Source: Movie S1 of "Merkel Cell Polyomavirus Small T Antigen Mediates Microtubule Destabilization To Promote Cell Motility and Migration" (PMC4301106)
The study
The authors express the viral small T antigen (ST) in cultured human cells and ask how it affects host cell proteins, the microtubule network and cell behaviour.

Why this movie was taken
It is one of a pair comparing HEK293 cells transiently transfected with EGFP alone or with EGFP-ST. Cells were seeded in a 96-well plate and transfected 12 h later; after another 12 h the medium was changed and imaging began on an Incucyte live-cell system. Grey is the transmitted-light image of all cells; green is EGFP fluorescence, marking transfected cells. Single field, no panels. Images were taken every 30 min for 24 h (49 frames). No clock or scale bar is printed. In the paper, individual cells were tracked in ImageJ.

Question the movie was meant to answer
How do the cells move, and how are they arranged relative to one another, over the 24 h of imaging?

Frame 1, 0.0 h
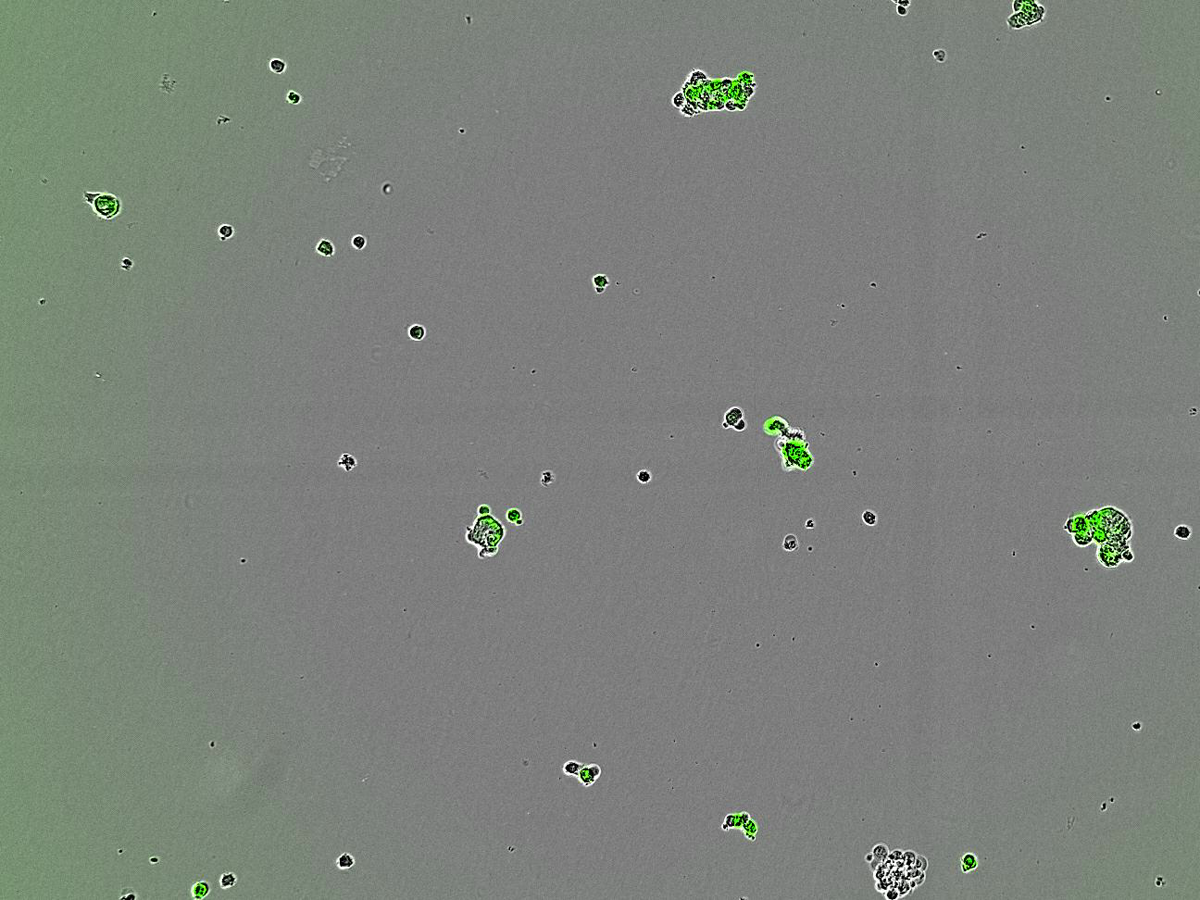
These are HEK293 cells, a human embryonic kidney line that normally attaches weakly to plastic through integrins and holds to its neighbours through cadherins, so it tends to grow in islands. To crawl, a cell must spread, push out actin-driven protrusions, grip the substrate and retract its rear, while microtubules help organise polarity and adhesion turnover. The experiment asks whether viral small T changes that behaviour. If this is the EGFP control, as file order suggests, it shows how far transfected cells move and how tightly they group without the viral protein.

About 12 h after transfection, the culture is sparse and poorly spread. Most single cells are compact and round, with no broad lamellae, so they probably have little traction; recent transfection and the medium change may contribute. Others sit in tight clusters, which could reflect cadherin adhesion, incomplete dissociation at seeding or division, and one frame cannot separate these. EGFP is already being made in many clustered cells and some singles, but one large cluster near the lower edge has almost none, as expected from patchy plasmid uptake. The diffuse signal along one side is background, not expression. Small, ragged bodies are probably dying cells or fragments. Movement cannot yet be judged.

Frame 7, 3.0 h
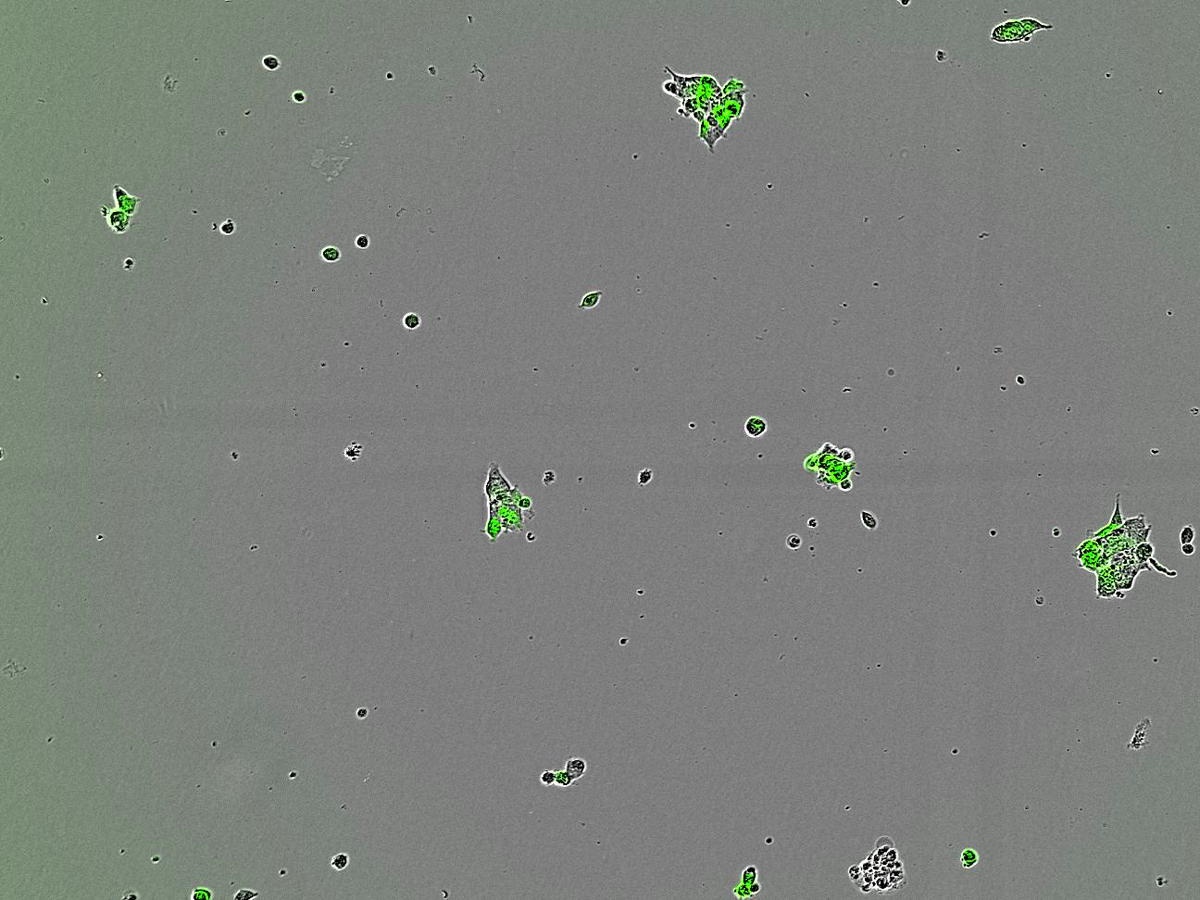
The clusters are gaining grip on the plastic and spreading as cohesive groups. The compact upper cluster flattens into a triangle with pointed corners, and the large right-hand one, spreading mainly after about 1.5 h, extends long, thin processes by 3 h. Probably actin-driven protrusions are pulling on new integrin adhesions while cell-cell contacts keep the groups together. Both EGFP-positive and dim cells form these edges, so spreading does not depend on visible EGFP.

Movement is mostly local rearrangement. The EGFP-rich right-middle cluster shifts only a couple of cell diameters while a protruding bright cell swings around it, then tightens by 3 h. A bright single cell joins the central cluster within the first hour, so contact as well as division can build groups; that cluster then spreads into a tapered shape. The small lower chain pivots without separating. Most singles stay round and nearly stationary, though a few become spindle-shaped. One rounded cell beside the right-middle cluster becomes EGFP-positive, suggesting continued expression. The EGFP-negative lower cluster remains rounded, perhaps poorly attached or unhealthy.

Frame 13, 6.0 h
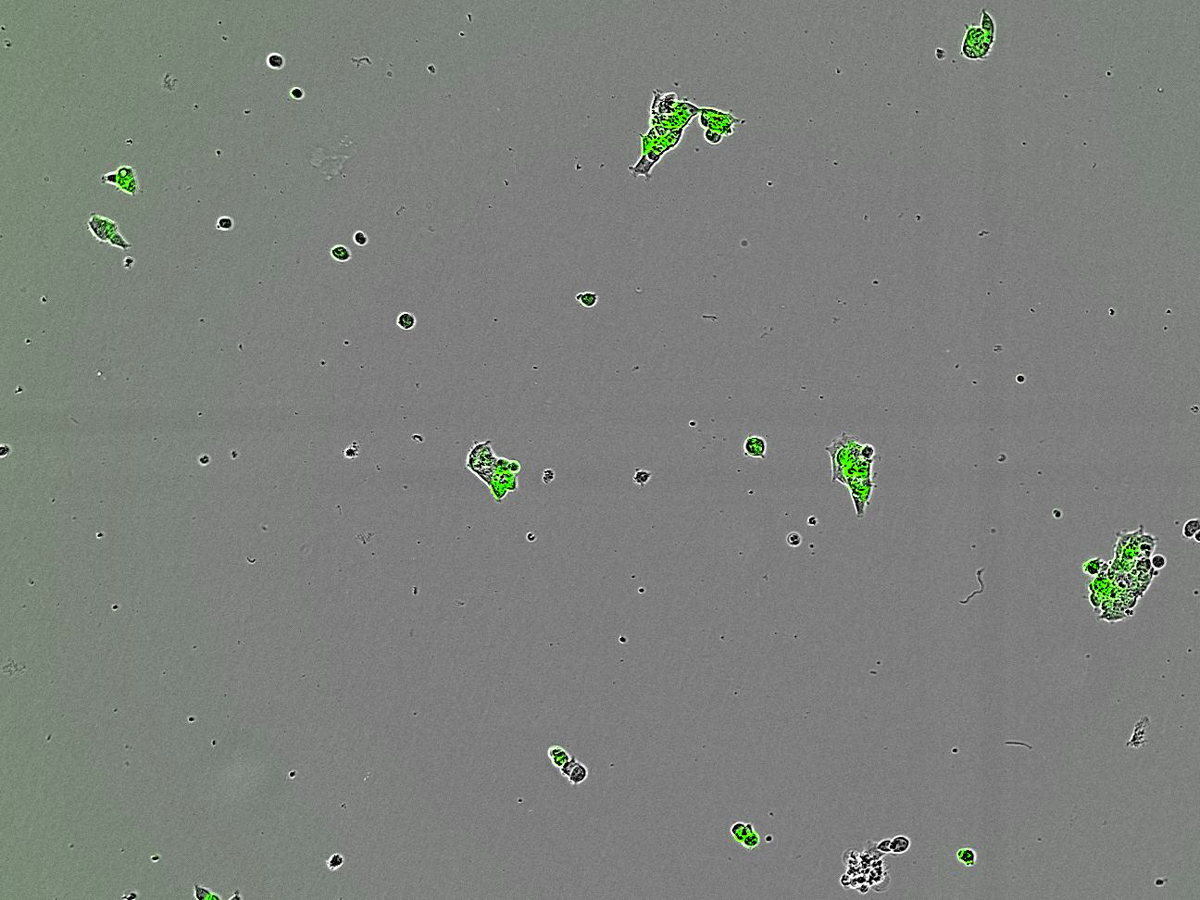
The groups are now attached well enough to pull on one another, so cell-cell contacts are being broken as well as made. The far-left pair pulls apart, drawing out a thin bridge by 4.5-5 h that has parted by 5.5 h, probably because traction at opposite ends exceeds adhesion between them. The upper cluster first contracts, then respreads and opens a gap, leaving two lobes joined by a narrow neck. Meanwhile, a dim spindle-shaped cell crawls to the EGFP-rich right-middle cluster and joins it by about 5.5 h, so this group grows by recruitment.

Protrusions are short-lived: the large right-hand cluster withdraws one long process within half an hour and the other within an hour, and the upper-right group retracts its tail before extending in another direction. This suggests polarity is repeatedly reset, favouring local wandering over directed travel. Most round singles still barely move. Two rounded cells now protrude from the EGFP-negative lower cluster, so not all of it is inert, though emergence and division cannot be distinguished.

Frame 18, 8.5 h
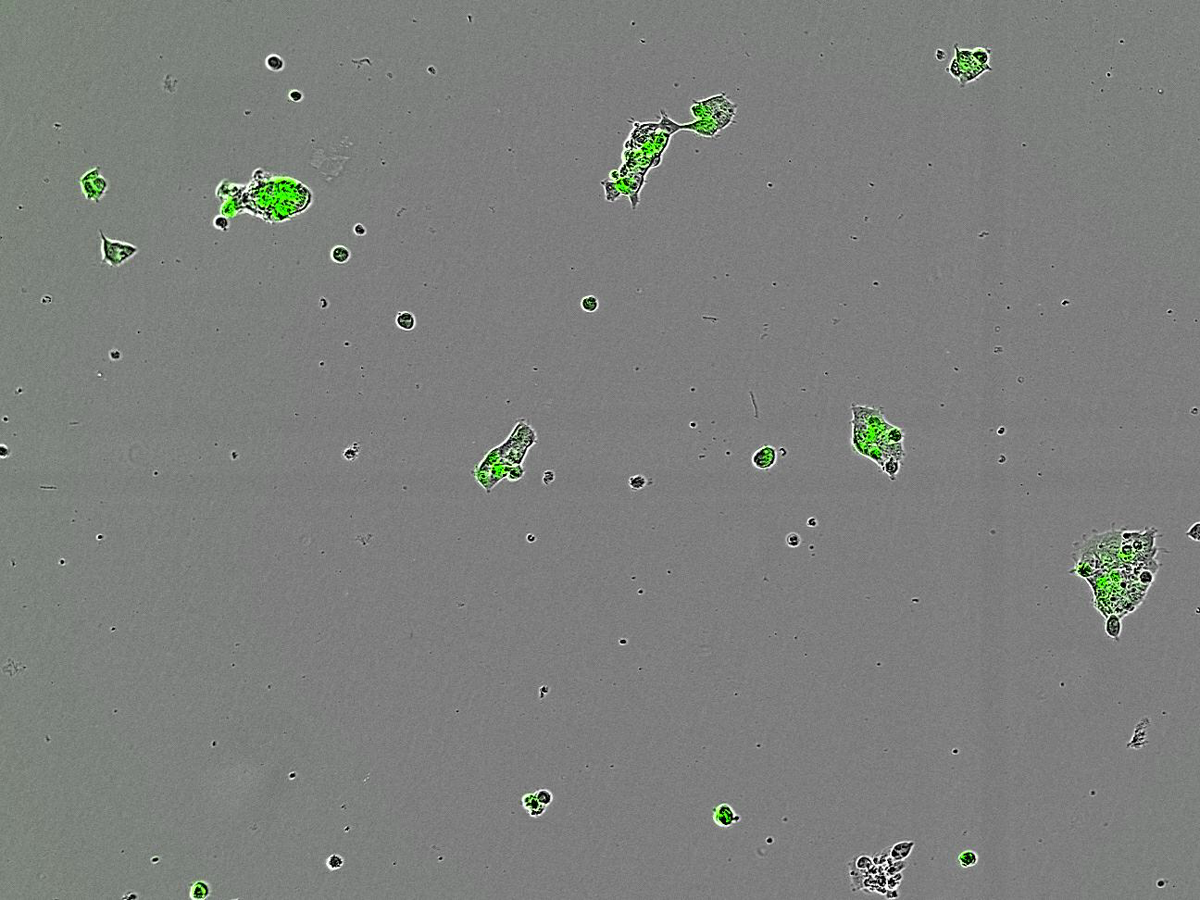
The attached groups keep remodelling by pulling and folding while staying together. In the upper cluster, the two lobes draw their neck into a thin strand but have not separated by 8.5 h, so cell-cell contact is still resisting traction. The central cluster swings its long axis through roughly a right angle, its dim cells leading at one end and EGFP-rich cells staying at the other, with little net travel. The lower chain folds into a compact knot. The large right-hand cluster flattens from about 7.5 h, putting out a broad, thin margin while its bright edge cell stays rounded at the rim.

A large EGFP-rich aggregate appears between 8.0 and 8.5 h beside a round single cell. It was absent half an hour earlier, far too fast for crawling or growth, so it probably drifted in and settled, and should not count as migration. Most other clusters and the background look dimmer at that same moment, so their weaker EGFP probably reflects rescaled display brightness, not lost expression. Most round singles remain in place.

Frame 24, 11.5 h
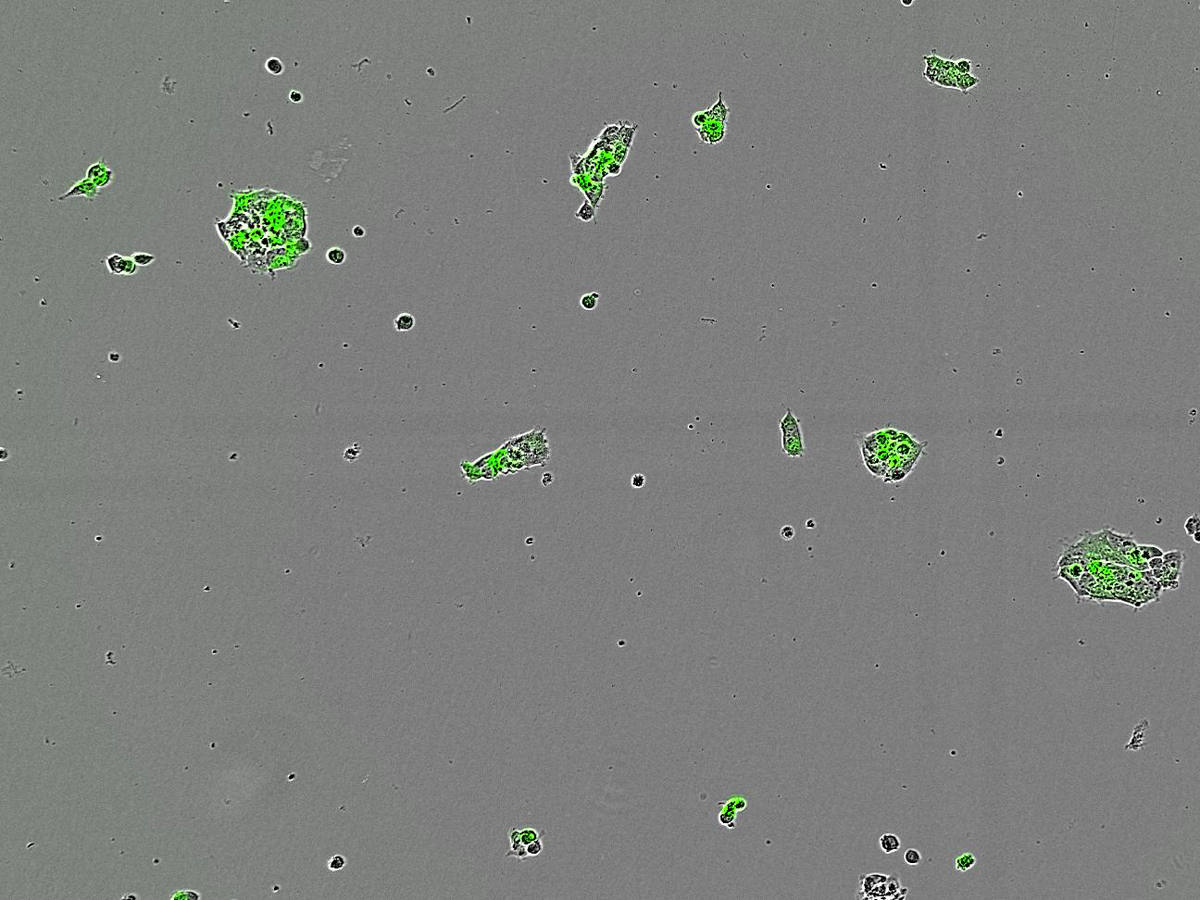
Traction has now overcome cell-cell adhesion in the upper cluster. Its strand thins to a fine thread that still holds at 10 h and has parted by 10.5 h, and the smaller lobe pulls in its process, leaving two independent islands. The EGFP-rich aggregate does the opposite: it flattens into a broad island with protrusions around its rim, touches the neighbouring dark round cell by 10 h and has apparently taken it into its edge by 11.5 h. This supports the idea that it settled as a viable group, now probably forming integrin adhesions.

The central cluster bends into a V as its ends pull in different directions, then straightens by 11.0-11.5 h with little net travel, as expected when opposing forces cancel.

Some singles are gaining grip too. The bright round cell left of the right-middle cluster elongates from about 10.5 h, and other small units now show two or more bodies, by division or unfolding. Two round cells have separated from the EGFP-negative lower cluster, so the earlier impression of inactivity was too strong.

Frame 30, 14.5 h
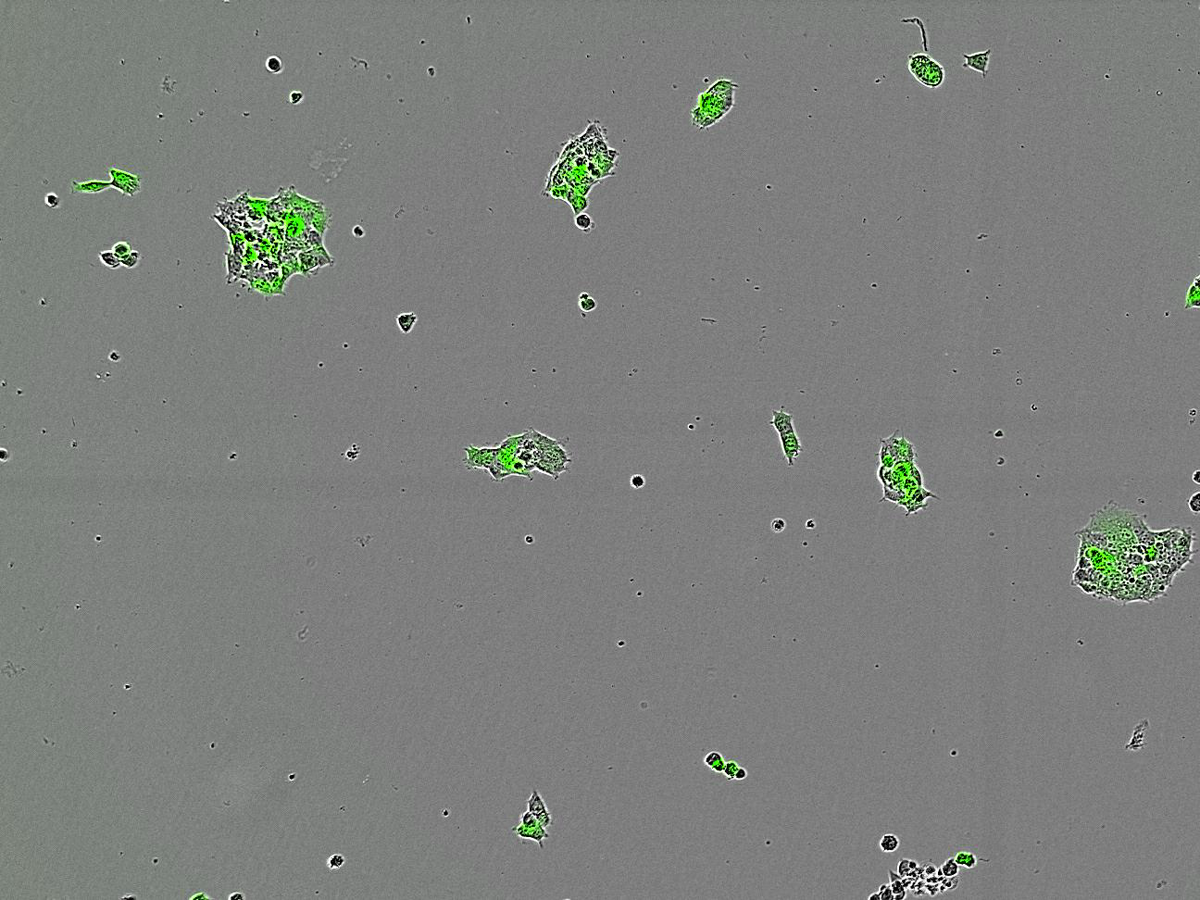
Islands are now growing by taking in neighbours while still splitting elsewhere, so grouping here is a shifting balance between traction and cell-cell adhesion. The broad EGFP-rich island keeps flattening, its area growing by nearly half, and sends out pointed corners. A second round neighbour shows two touching bodies at 12 h, perhaps a division, compacts again, touches the island's rim by 13-13.5 h and has flattened into it by 14.5 h; the advancing edge probably helped, so this joining need not be fast single-cell migration. The central cluster likewise spreads over a small ragged body that had stayed put, probably a dying cell or fragment.

The upper-right group stretches out by 13 h and has split by 14 h: the larger part recoils into a smooth oval, while a small spread cell moves off. One member of the old far-left pair resolves into two EGFP-positive cells by 13.5 h, drawn out but linked by a thin neck.

The lower chain spreads flat but shifts only about one cell diameter. The EGFP-negative cluster loosens into rounded bodies that reach a nearby EGFP-positive cell; weak attachment or declining health could explain this. Most isolated round cells remain nearly stationary.

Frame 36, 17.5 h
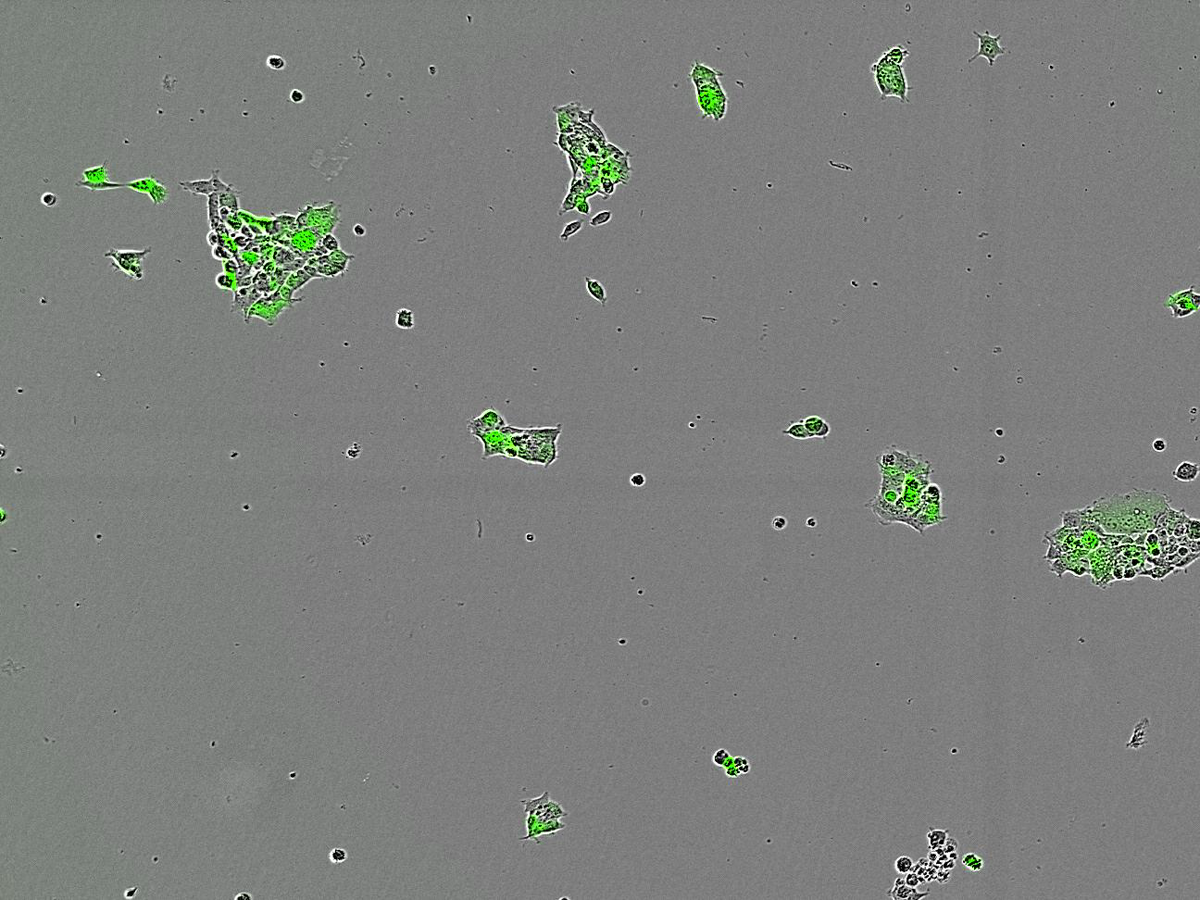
The broad EGFP-rich island is becoming a polarised group without scattering. From about 15 h, dim cells at its corner nearest the far-left pair spread outward, and by 17-17.5 h they form a tapering arm still joined to the island. These edge cells are probably pulling on new adhesions while cell-cell contacts hold them back. A rim cell on the opposite side rounds up at 16-16.5 h, and more bulge along the arm side by 17.5 h, through mitotic rounding or local loss of grip.

Division probably adds cells too: the round cell touching the upper cluster becomes two bodies by 15 h, which spread into two similar spindle-shaped cells by 17 h. Two small round units nearby and at far left also flatten, so more cells are gaining traction.

The far-left pair stays tethered, the upper-right oval respreads, and the large right-hand cluster spreads sideways. The EGFP-positive cell near the EGFP-negative cluster is separate again by 17 h, so that contact was weak.

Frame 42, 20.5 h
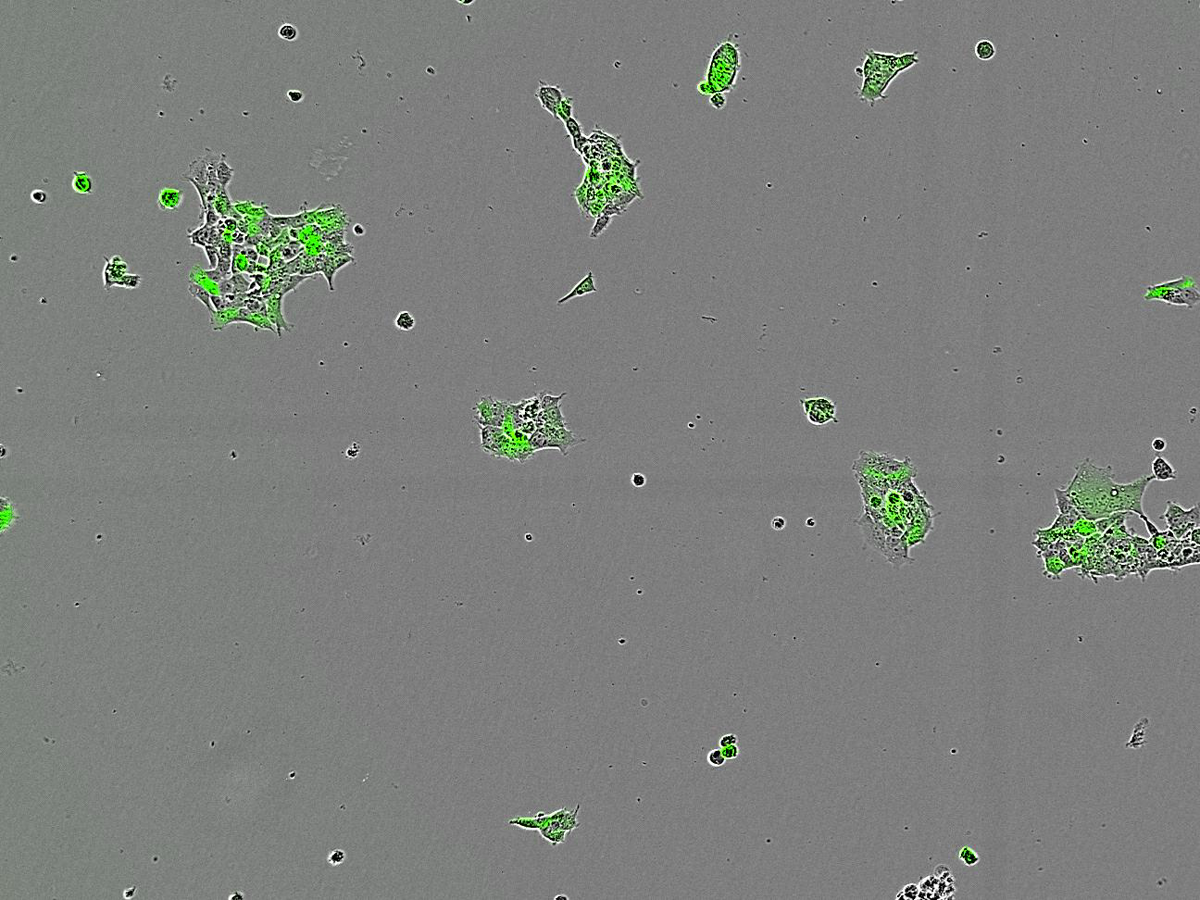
Traction is now pulling links apart while the larger islands hold together. The far-left pair's tether parts by 18 h. The cell nearer the island rounds by 19 h and stays round, and its partner rounds by 20.5 h, so neither uses its freedom to travel. Lost adhesion or mitotic rounding could explain this, but no division is visible.

In the broad island, the arm shortens and respreads, and an EGFP-positive rim cell that was round at 17.5 h flattens outward. That rounding was therefore reversible. Its edges now curve inward between anchored corners, consistent with contractile tension.

The upper cluster draws its far end into a single file from about 19 h, still joined by cell-cell contacts. The two probable sister cells below it come back together by 18.5 h and reach its opposite end by 20 h, so newly divided cells can return to a group. The large right-hand cluster similarly opens gaps around a broad, thin, EGFP-dim sheet.

The small cell that left the upper-right group rounds up by about 19 h and stays round. The EGFP-negative cluster slides partly out of view still rounded, probably carried by drift or by flatter attached cells at its edge.

